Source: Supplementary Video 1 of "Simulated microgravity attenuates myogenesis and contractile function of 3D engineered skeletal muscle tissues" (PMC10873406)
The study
The authors build 3D engineered muscle tissues (EMTs) from C2C12 mouse myoblasts in a collagen/Matrigel gel held between two PDMS posts, one flexible and one rigid, and use them to study myotube formation and function in standard gravity and in simulated microgravity on a random positioning machine.

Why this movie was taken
It is part of testing the EMT platform with field electrical stimulation (20 V, 4 ms pulses). The paper uses 1 Hz and 20 Hz; the file's caption points to 1 Hz. One grayscale, transmitted-light-like view with no fluorescent marker; one tissue spans two posts, and the frames do not label which post is flexible. The paper tracks deflection of the flexible post at 30 fps to calculate force. Tissue age and gravity condition are not stated for this file; standard culture is likely. No clock or scale bar; posts are stated to be 1.5 mm in diameter. Playback speed is not stated.

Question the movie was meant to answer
How, if at all, do the tissue and its posts behave over time during electrical stimulation?

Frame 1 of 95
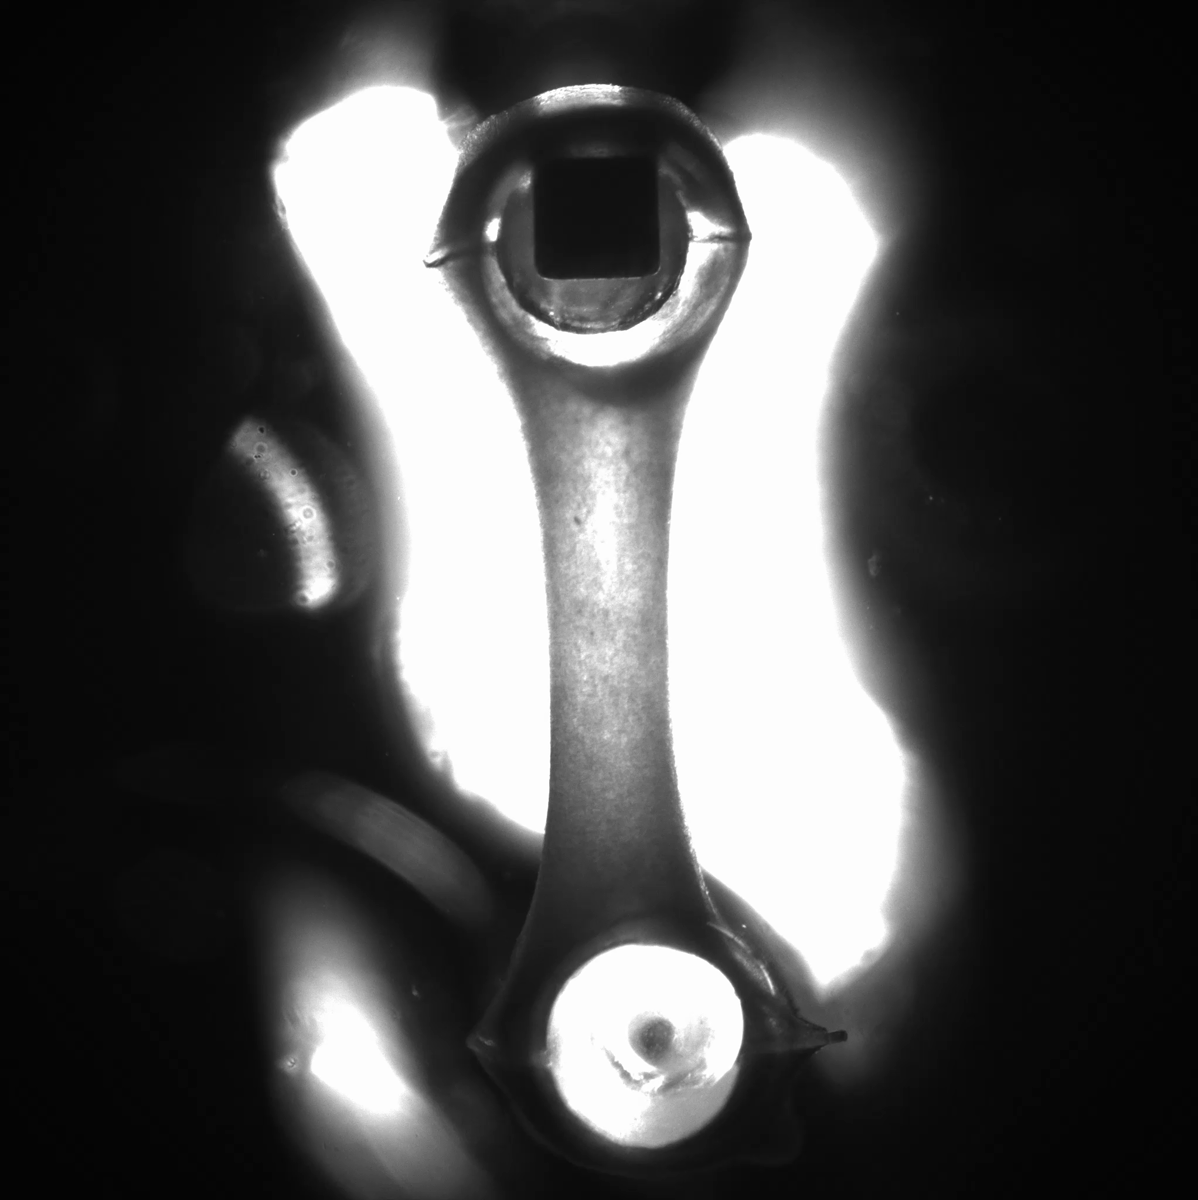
The muscle tissue is a strip of C2C12 cells in collagen/Matrigel, anchored around two PDMS posts. In such cultures, myoblasts pull on the gel and compact it, and tension between the posts guides them to align and fuse into multinucleated myotubes. This tissue shows that history: it has drawn into a smooth, narrow waist, widens where it wraps each post, and looks dense in transmitted light. Single myotubes and sarcomeres cannot be resolved, so fusion and maturity are inferred.

The experiment asks whether the myotubes can turn an electrical pulse into force. Each field pulse should depolarise their membranes, T-tubule voltage sensors should trigger calcium release from the sarcoplasmic reticulum, and calcium binding to troponin should let myosin pull on actin. If enough myotubes shorten together, the flexible post should bend toward the rigid one, then spring back as calcium is pumped away. At 1 Hz, separate twitches are expected.

For now the strip is intact, attached at both ends and taut without visible slack, consistent with a resting pull from cells and matrix. One frame cannot tell rest from contraction. The post with the opaque square insert may be the flexible one, but only movement can test that.

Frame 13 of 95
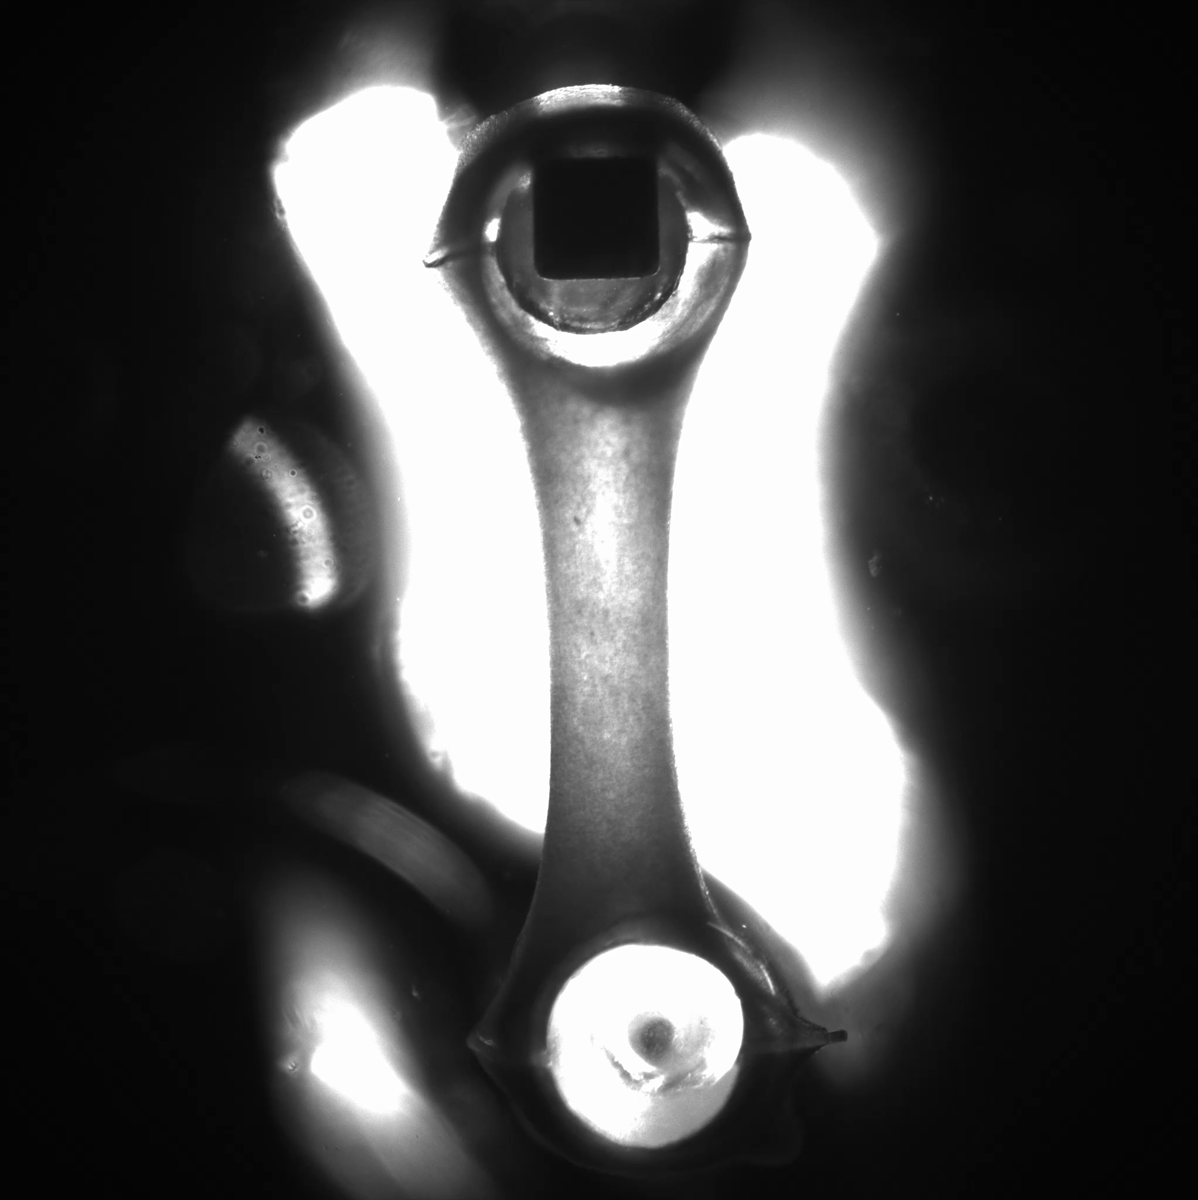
The muscle tissue is almost at rest, but it makes one faint pull before settling again. The post with the square insert, and the small dark speck in the strip near it, shift less than 0.01 mm toward the opposite post around frame 10 and are nearly back by frame 13. The opposite post stays put, and so does the tissue near it. The collar edge on the side away from the speck moves almost twice as far as the other edge, so the pull seems to come from a small group of myotubes in the middle of the strip, on that side.

A weak, one-sided pull looks like local spontaneous activity, which a few unstimulated C2C12 myotubes do show in culture (PMC3534077). A pulse that recruits only a few myotubes, or a small mechanical disturbance, would look similar. Otherwise the strip stays straight, with its steady pull apparently balanced by the posts.

If the movie keeps the paper's 30 frames per second, these twelve frame steps cover about 0.4 s, less than one cycle at 1 Hz, so the tissue may be between pulses or not yet stimulated. In most myotubes calcium is probably still held in the sarcoplasmic reticulum, with few cross-bridges active.

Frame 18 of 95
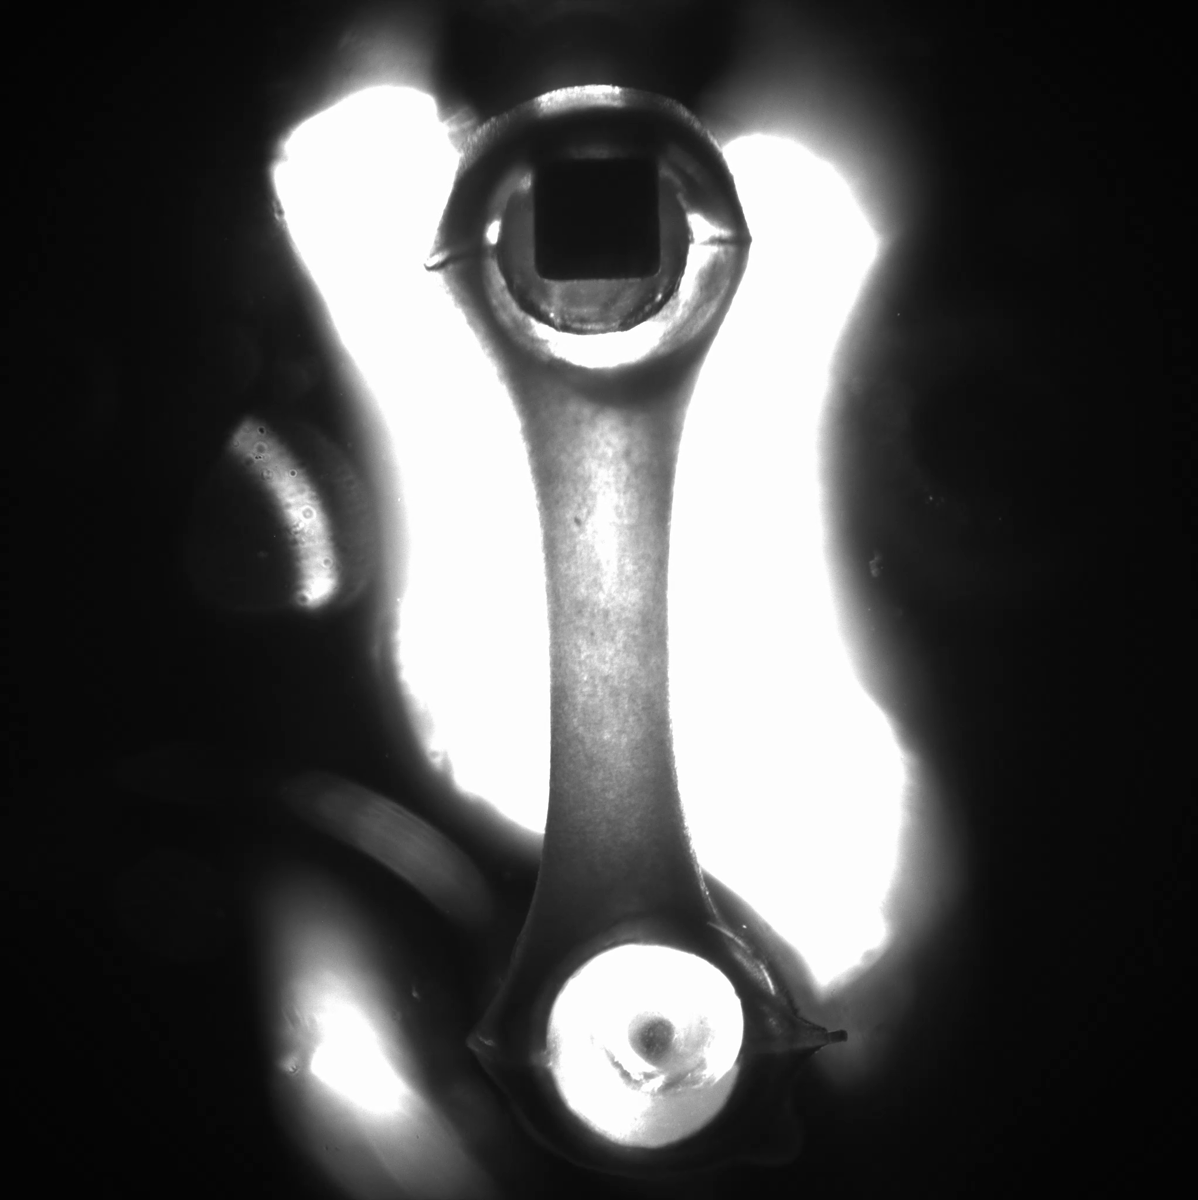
The tissue appears to be starting to pull. It stays at its baseline for most of the interval, then at the last step the collar around the square-insert post shifts slightly toward the opposite post, most clearly at the small ridges on either side. The opposite post and its collar stay put, so this is not the whole view drifting. The insert itself barely moves, so the displacement is only a hint of bending.

If the movie runs at 30 frames per second, the shift takes about 33 ms, far too fast for gel compaction or myoblast crawling. It fits the start of an evoked twitch, with calcium released in many myotubes and myosin beginning to shorten them together. The pulse is not marked, so a spontaneous contraction or a mechanical disturbance remains possible. The direction supports the square-insert post being the flexible one. A larger pull followed by recoil would confirm a twitch.

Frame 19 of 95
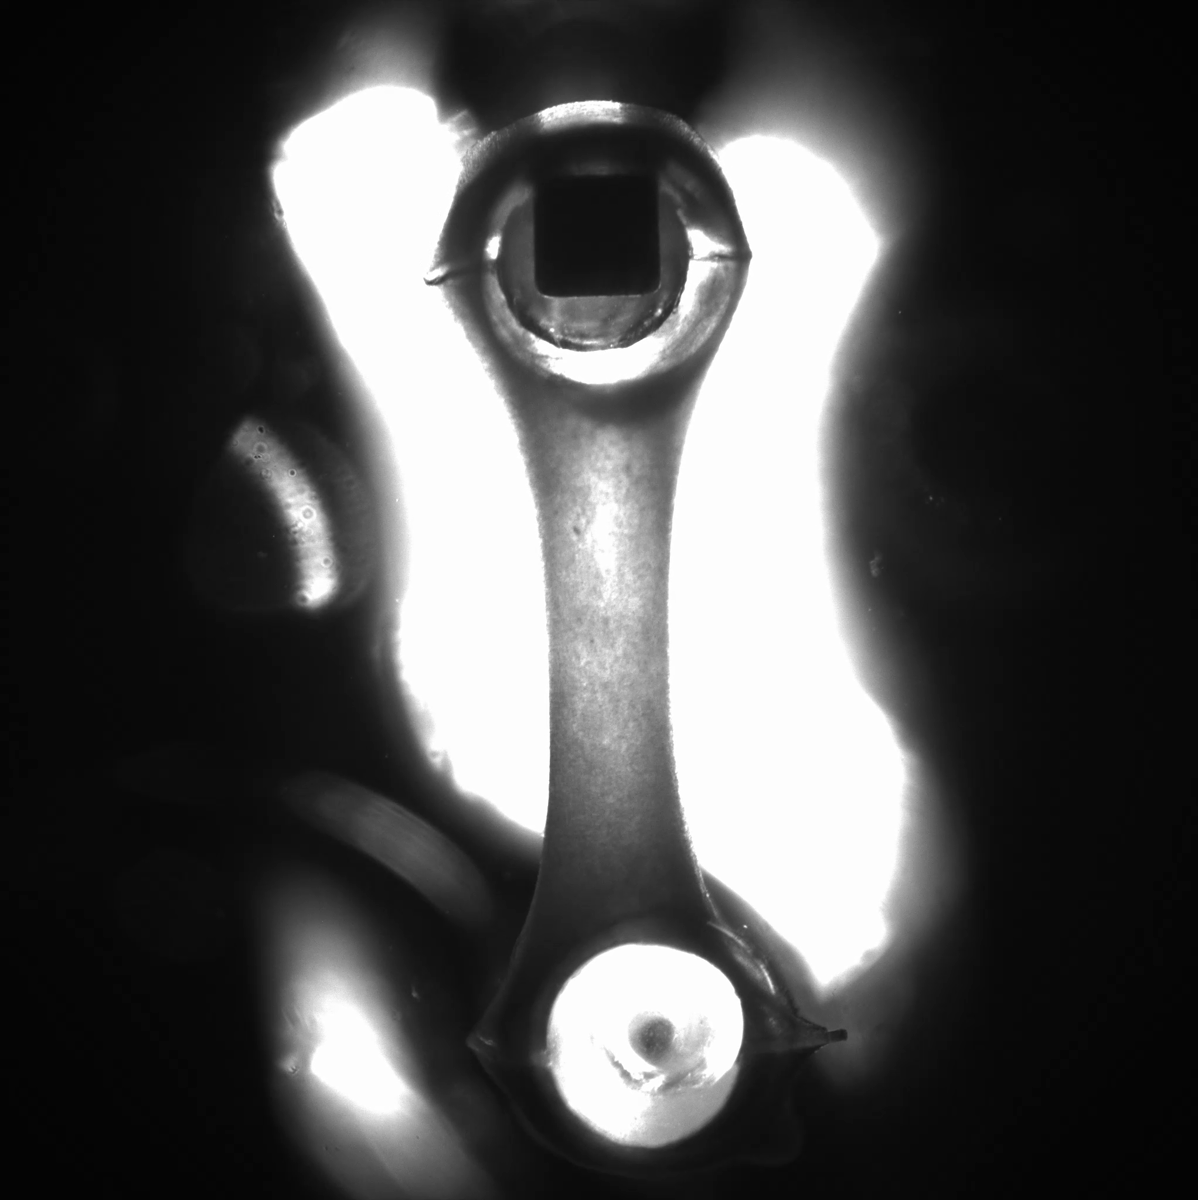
The myotubes are now pulling together hard enough to bend a post, so the shift in the previous note was the start of a real contraction. In one frame step, the square-insert post and its collar move together toward the opposite post by roughly a tenth of a millimetre, judged against the 1.5 mm post diameter. The opposite post stays put, so the square-insert post is very probably the flexible one.

The dark speck in the strip moves the same way but less far than the post, and tissue near the fixed end hardly moves. This suggests shortening, by about 3%, is spread along the strip rather than confined to the collar.

At 30 frames per second this takes about 33 ms, fitting the fast rise of a twitch: probably calcium has flooded many myotubes and cross-bridges are cycling together. Whether a pulse triggered it is still unmarked, and recoil has not yet been seen.

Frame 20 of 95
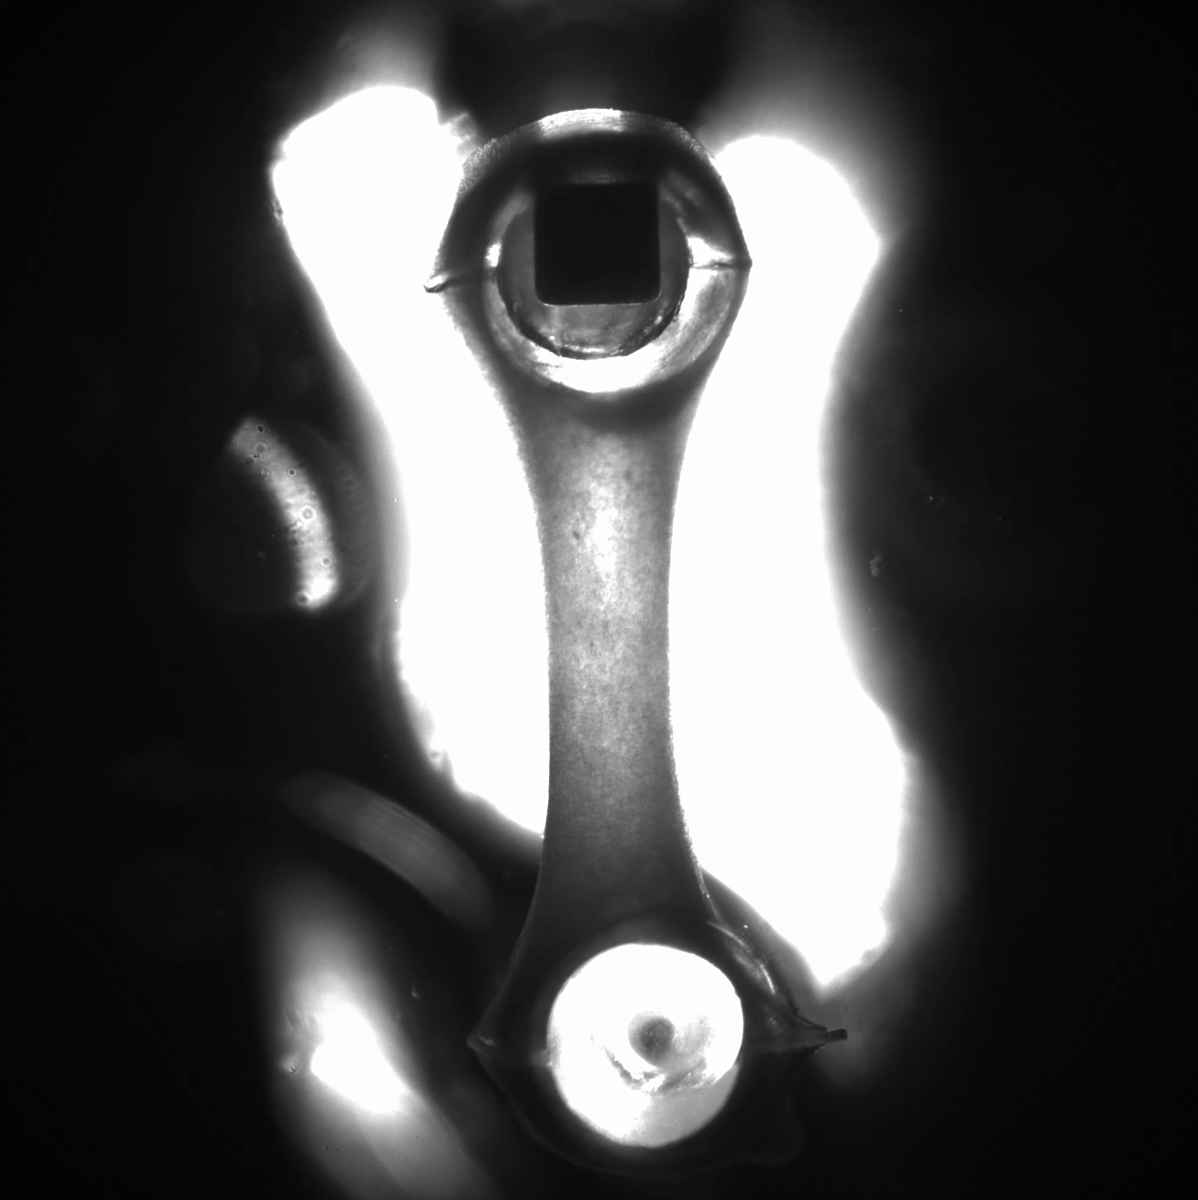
The myotubes are still shortening, but the pull is slowing. The flexible post and its collar travel on toward the fixed post by about 0.06 mm, half of the previous step, while the fixed post stays put. This brings the total to roughly 0.2 mm, or about 4% of the strip between the posts. The dark speck moves the same way by about half as much, so tissue on both sides of it is shortening, and the collar remains firmly seated on its post.

A slowing rise is expected as a twitch nears its peak: the bending post pushes back harder, and calcium release has probably ended, with the sarcoplasmic reticulum pumps already starting to take it back up. Cross-bridges still generate enough force to bend the post further. At 30 frames per second, the rise has lasted about 0.1 s, plausible for immature C2C12 myotubes. The peak and recoil have yet to appear.

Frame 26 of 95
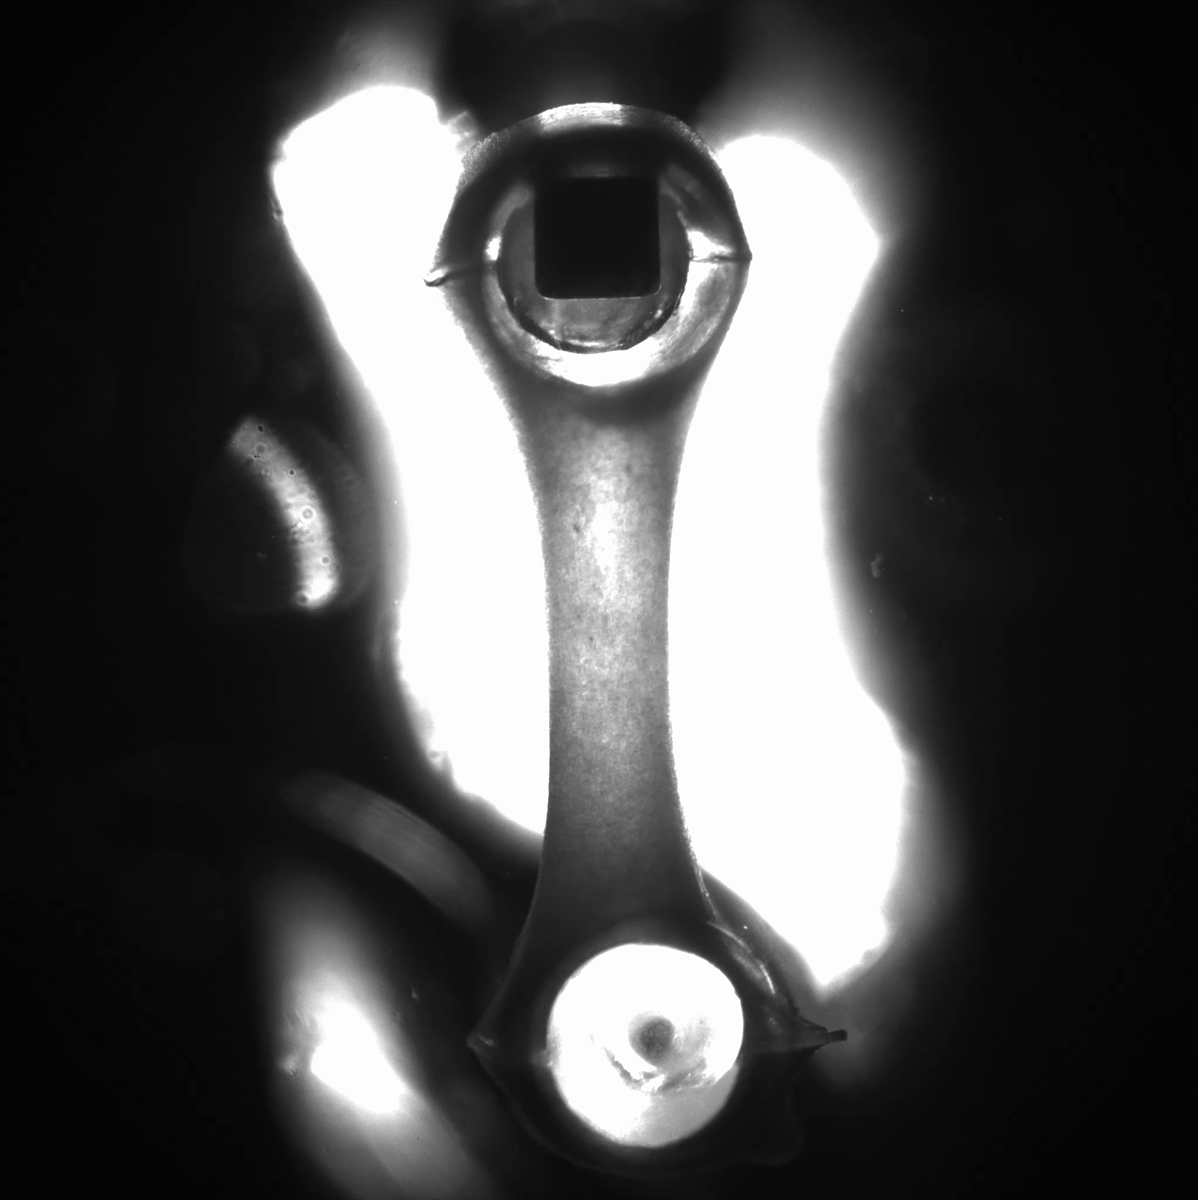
The myotubes reach the peak of their twitch and begin to relax, supplying the recoil the earlier notes were waiting for. The flexible post moves only about 0.025 mm further toward the fixed post, pauses for about a frame, then moves back, slowly at first and then faster. By the end it has recovered roughly 0.07 mm of a peak near 0.22 mm, so the tissue is still well shortened. The fixed post stays put.

Relaxation is uneven. The dark speck turns back first and has already lost half of its displacement, while the post has lost only a third. The tissue between the speck and the fixed post is therefore re-lengthening first, while the tissue next to the flexible post stays short for longer.

At the peak, myosin's pull roughly matches the bent post's elastic resistance. Sarcoplasmic reticulum pumps then probably lower calcium enough for troponin to switch thin filaments off, so cross-bridges detach faster than they reform and the post stretches the strip out. At 30 frames per second, the peak comes about 0.1 to 0.15 s after onset, and relaxation is already slower than the rise, as expected when calcium clearance lags release. A single unfused twitch is now the best reading, although its trigger remains unmarked.

